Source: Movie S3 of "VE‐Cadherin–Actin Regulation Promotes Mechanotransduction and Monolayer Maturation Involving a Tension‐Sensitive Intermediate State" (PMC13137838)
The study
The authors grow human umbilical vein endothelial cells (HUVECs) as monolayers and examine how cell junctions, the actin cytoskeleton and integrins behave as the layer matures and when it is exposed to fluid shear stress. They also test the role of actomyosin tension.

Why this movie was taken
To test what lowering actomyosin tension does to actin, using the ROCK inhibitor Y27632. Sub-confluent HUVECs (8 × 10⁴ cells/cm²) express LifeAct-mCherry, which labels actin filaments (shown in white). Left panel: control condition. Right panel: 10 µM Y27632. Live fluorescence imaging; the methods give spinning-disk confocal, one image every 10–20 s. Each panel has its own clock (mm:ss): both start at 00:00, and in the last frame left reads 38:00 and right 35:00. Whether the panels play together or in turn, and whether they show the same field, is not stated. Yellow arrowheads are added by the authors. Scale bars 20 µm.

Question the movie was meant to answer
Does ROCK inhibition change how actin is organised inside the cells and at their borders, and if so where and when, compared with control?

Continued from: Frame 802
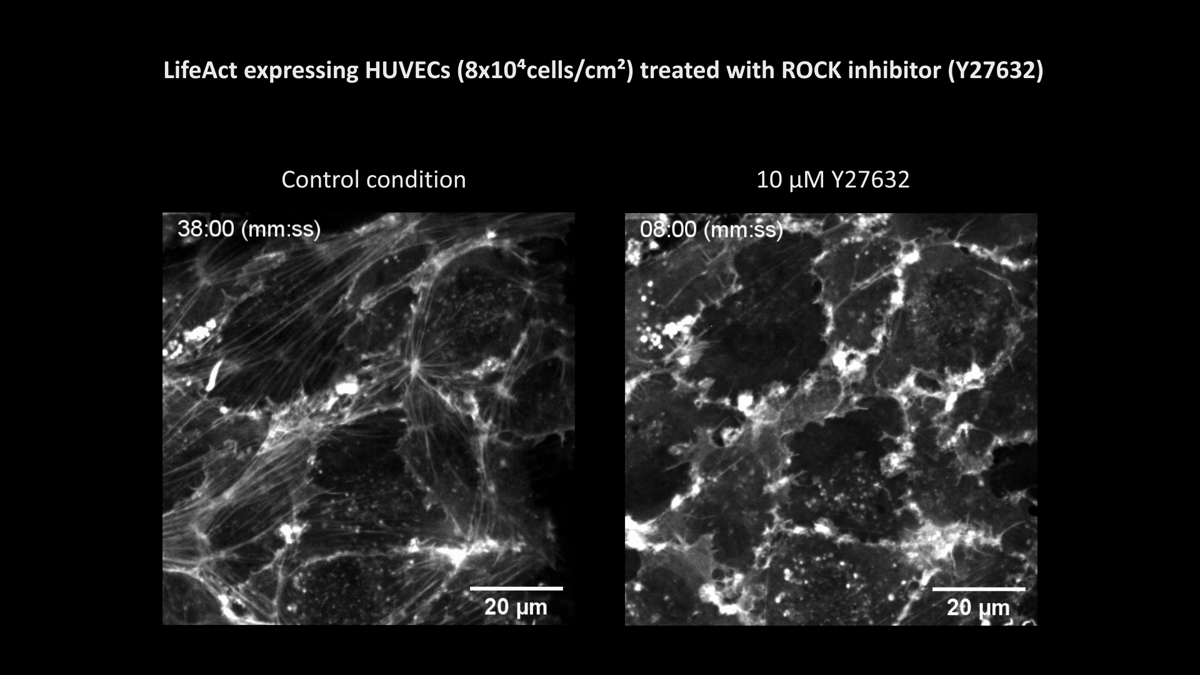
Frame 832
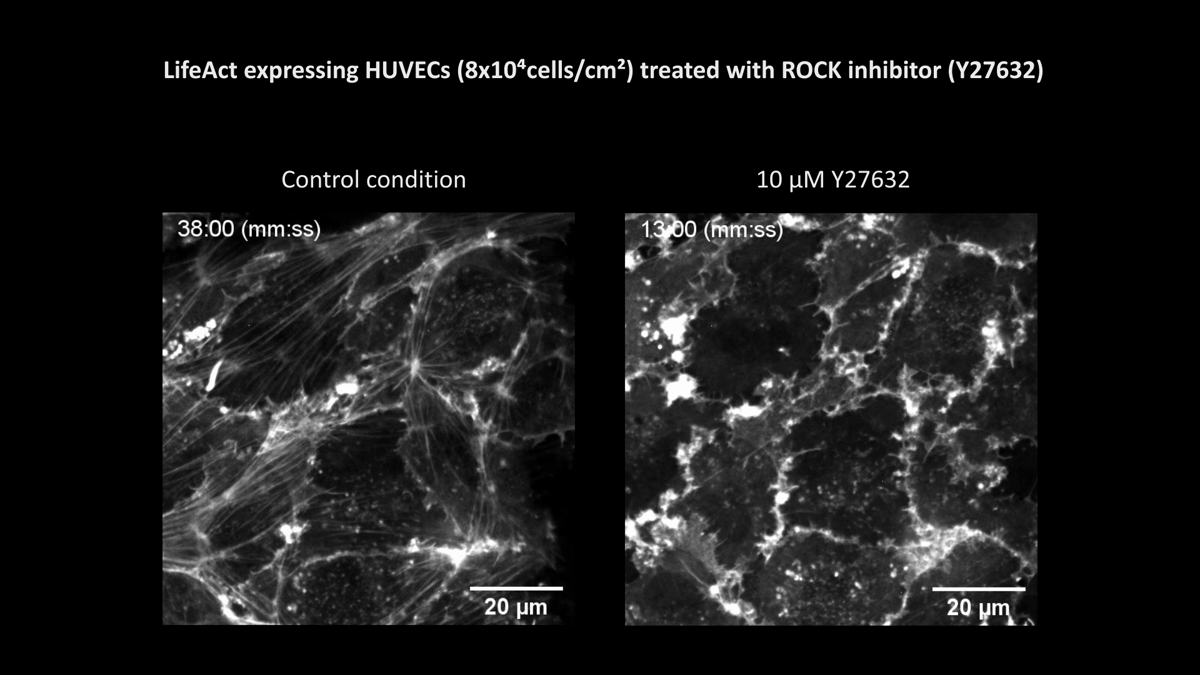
With ROCK inhibited, the cells are resolving some broad border protrusions into narrower, spiky actin lines, while others keep flaring. The central cell shows this best: large patches on its right border at 09:00 break up by 10:00, line up by 11:00 and form a nearly straight, beaded line by 12:00. Its left border goes from scattered spiky foci to a more continuous line by 13:00. Probably, overlapping lamellipodia withdraw and leave actin at renewed adhesions, with spikes as filopodia or retraction fibres; without a VE-cadherin label, adhesion renewal remains a guess. Linear border actin can therefore form with little visible stress-fibre support, though residual tension is possible.

Protrusion has not stopped: a fan spreads at the lower-left contacts and dense patches appear on the upper-right cell's far border by 13:00. The meshwork at the lower-right cell corner outlasts these flares. The contact beside the upper-right cell, nearly continuous at 09:00, thins at 10:00 and is filled again but beaded by 13:00, so such lines are refilled repeatedly rather than fixed.

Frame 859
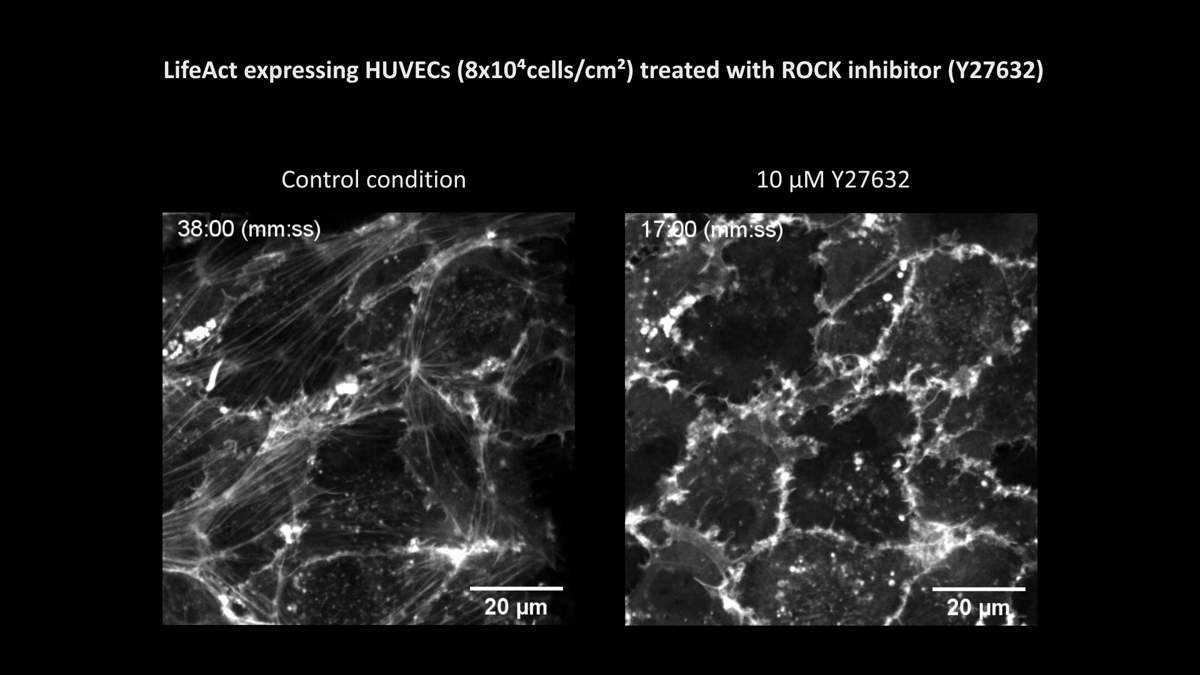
With ROCK still inhibited, the cells settle further into a border-centred actin network, with large ruffles giving way to thin, spiky lines and flatter sheets. Dense accumulations at the upper-left contacts and on the upper-right cell's far border shrink by 14:00 to 15:00. The central cell's left border thickens at 14:00, then narrows to a fringed line that lasts to 17:00, while its neighbour on that side gains a rounder outline.

Not every protrusion is brief: the lower-left fan persists and by 17:00 forms a crescent around an adjacent cell. From 14:00 a fine arc crosses the grey sheet above the rounded neighbour, so two cells probably overlap there, with low tension letting lamellipodia spread without quick withdrawal. New sheet growth reaches over the central cell's upper-left corner by 17:00.

No stress-fibre array returns, although straight bundles survive in the upper cells. The central cell's contacts stay closed, but the sharply bounded dark area at the layer's edge, beyond its right-hand neighbour, remains open at about 50 µm², so widespread protrusion has not sealed it. Adhesion strength cannot be read from LifeAct.

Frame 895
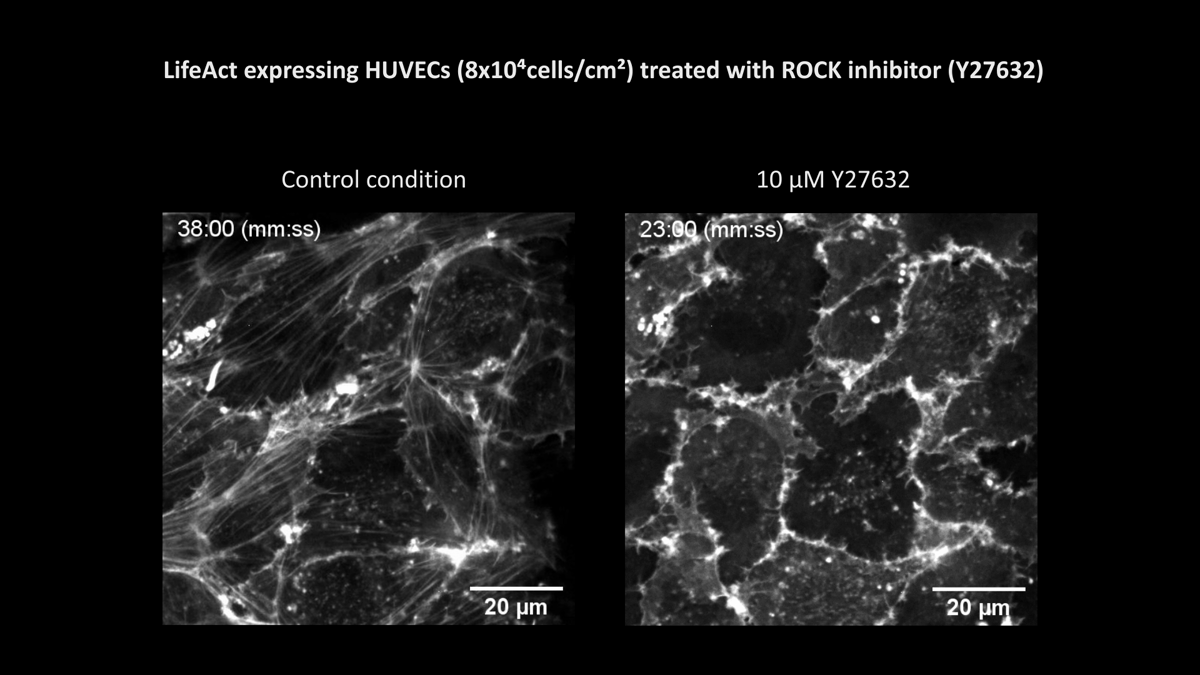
With ROCK still inhibited, the cells run repeated rounds of protrusion along borders whose overall layout now changes little. At the lower-left contacts, actin builds from 18:00, erupts into dense ruffles at 20:00 to 21:00, then flattens by 23:00 into a thin sheet over the area where the crescent-bordered cell had been distinct. Branched actin probably drives the flare, and low tension may ease the spreading that follows.

The central cell's left border works differently: a dense segment at 18:00 and a ring-shaped patch at 22:00 each disappear within about a minute, leaving a fringed line. A stable adhesion there would explain this recovery, but no junction marker confirms it. Beside it, an arc inside the rounded neighbour and grey sheet between arc and border strengthen the case for overlap.

Small dark slits beside the dim upper-left cell might be gaps or just thin, weakly labelled edges. Stress-fibre arrays remain absent, apart from isolated straight bundles.

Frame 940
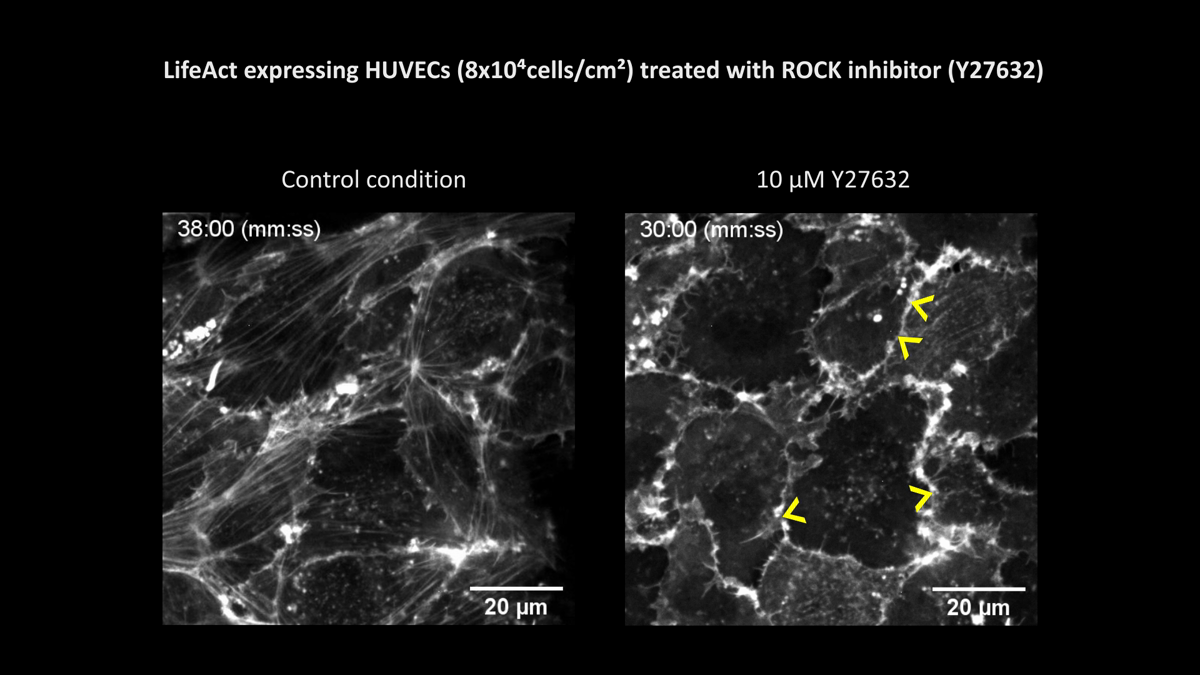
With ROCK still inhibited, the cells are concentrating actin into beaded lines along their contacts, while broad ruffles come and go around them. The authors' arrowheads, present from 27:00, probably mark this junction-associated actin: the contact left of the upper-right cell and both sides of the central cell. The right-hand line thickens by 30:00, while the left stays thin and fringed. Actin at adhesions, perhaps Arp2/3-nucleated, could maintain these lines without thick stress fibres, but stacked ruffles remain possible.

Protrusion continues: ring-shaped ruffles flare beside the rounded neighbour at 25:00 and are gone by 26:00, and the lower-left sheet draws back, exposing the dark cell area again. Above the central cell, protrusions enclose a bay of its dim surface by 26:00 to 27:00 and narrow it by 30:00, so this dark opening is more likely cell surface being covered than a gap.

Fine parallel streaks emerge across the upper-right cell, clear by 30:00, where scattered puncta dominated before. Thin bundles are therefore probably forming anew despite the inhibitor, far short of control's arrays, although a focus shift toward the cell base could also reveal them.

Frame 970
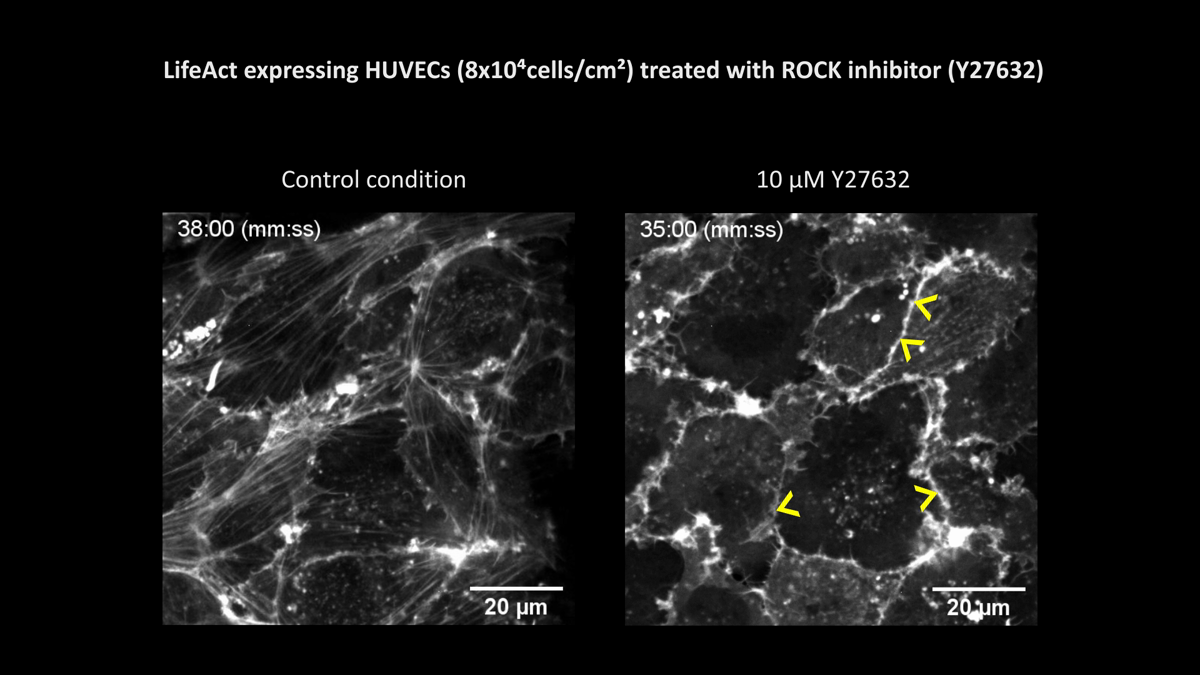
With ROCK inhibited to the end of the recording, the cells maintain a border-centred actin network, with thin junctional lines outlasting the ruffles around them. The contact left of the upper-right cell stays continuous and sharpens, while a patch on the central cell's left border at 30:00 to 31:00 fades to a thin line by 32:00. The right border stays thick but becomes more ragged. Above the central cell, the dark opening is covered by 32:00 to 33:00 and a continuous arched line follows, fitting lamellipodia spreading over the cell's dim surface.

Flares still last about a minute, as on the rounded neighbour's outer border at 34:00, whereas actin builds at cell corners by 35:00. Beside the central cell's lower-left corner, dark spots appear from 31:00 and reach about 5 µm² by 34:00. They are as dark as the open edge of the layer, so small new gaps are likely.

Compared with control, ROCK inhibition thus triggers widespread protrusion and the start of fibre loss within the same minute, with about half the aligned fibres' total loss reached by 02:00 and most by 05:00. Fine streaks remain in the upper-right cell. In other HUVEC work, blocking Arp2/3 or Rac stops similar junctional lamellipodia (PMC5738342), so they probably sustain the borders here, but neither they nor adhesion are labelled, and the sequential design leaves time and drug partly confounded.

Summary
Two actin systems share these endothelial cells: long bundles, probably stabilised by ROCK-driven myosin II, and short-lived border protrusions, probably built by Rac and Arp2/3. With ROCK active, parallel stress fibres persisted throughout the 38 minutes of control. Fibres tightened into a star-shaped node by about 09:00 and a border cable stood by 18:00, though an apparent recording break just before it hides how fast it formed. Rounded or ruffled protrusions flared locally, as in repeated rounds at 24:00 to 29:00.

On the Y27632 clock, protrusions appeared on many borders by 01:00, raising actin-dense area from 5.0% to 8.6% of the field and to about 11% by 05:00, against 3.6 to 7.3% in control. Clearly aligned fibres fell from 42% of cell-body area to 34% at 01:00, 24% at 03:00 and 15% at 05:00, when the node was gone. Ruffles then flared repeatedly, while spiky actin lines settled along contacts from about 12:00 and outlined most cells by 17:00. From 27:00 to 35:00, several lines outlasted the ruffles around them. A dark area at the layer's edge widened by 03:00 and stayed open. Force, myosin activity and adhesion were not measured.

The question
Partly. Actin clearly changes from fibres crossing cell bodies to a border network after Y27632. Widespread protrusion and fibre loss both begin by 01:00, most loss is complete by 05:00, and border lines dominate from 17:00 to 35:00. Control at 25:00 and 38:00 keeps its fibres and node, with only local protrusions, although its 18:00 cable shows that border bundling alone is not drug-specific.

Matching landmarks in control at 38:00 and Y27632 at 00:00 indicate one field filmed sequentially, with an unstated interval between, so time and drug are partly confounded, though the abrupt change favours the drug. One field, no washout and no tension readout limit the link to actomyosin tension.

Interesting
Protrusion surges while most long fibres still stand. ROCK may restrain Rac separately from holding bundles together, or a small tension drop may suffice. Fibre weakening starts in the same minute, so one image per minute cannot say which comes first. Imaging every few seconds with Rac and myosin light-chain phosphorylation sensors, with vehicle, blebbistatin and Arp2/3 inhibition, would test it.

Straight border lines emerge from ruffles with little stress-fibre support, as on the central cell's right border from 09:00 to 12:00. Overlapping lamellipodia might renew adhesions that organise actin without strong pull. The sequence is clear, the adhesion role uncertain; VE-cadherin co-imaging and Arp2/3 inhibition during established treatment would test it.

Fine parallel streaks emerge in the upper-right cell late in treatment, clear by 30:00, where puncta dominated before. They could reflect incomplete inhibition, MLCK-driven myosin or formin-built bundles, although 10 µM Y27632 removed phosphorylated myosin light chain in HUVECs by one hour elsewhere (PMC5738342). I am moderately sure they are new fibres rather than a focus change, not of their cause. Dose series, phospho-myosin staining and MLCK or formin inhibition would distinguish these, with washout testing recovery.

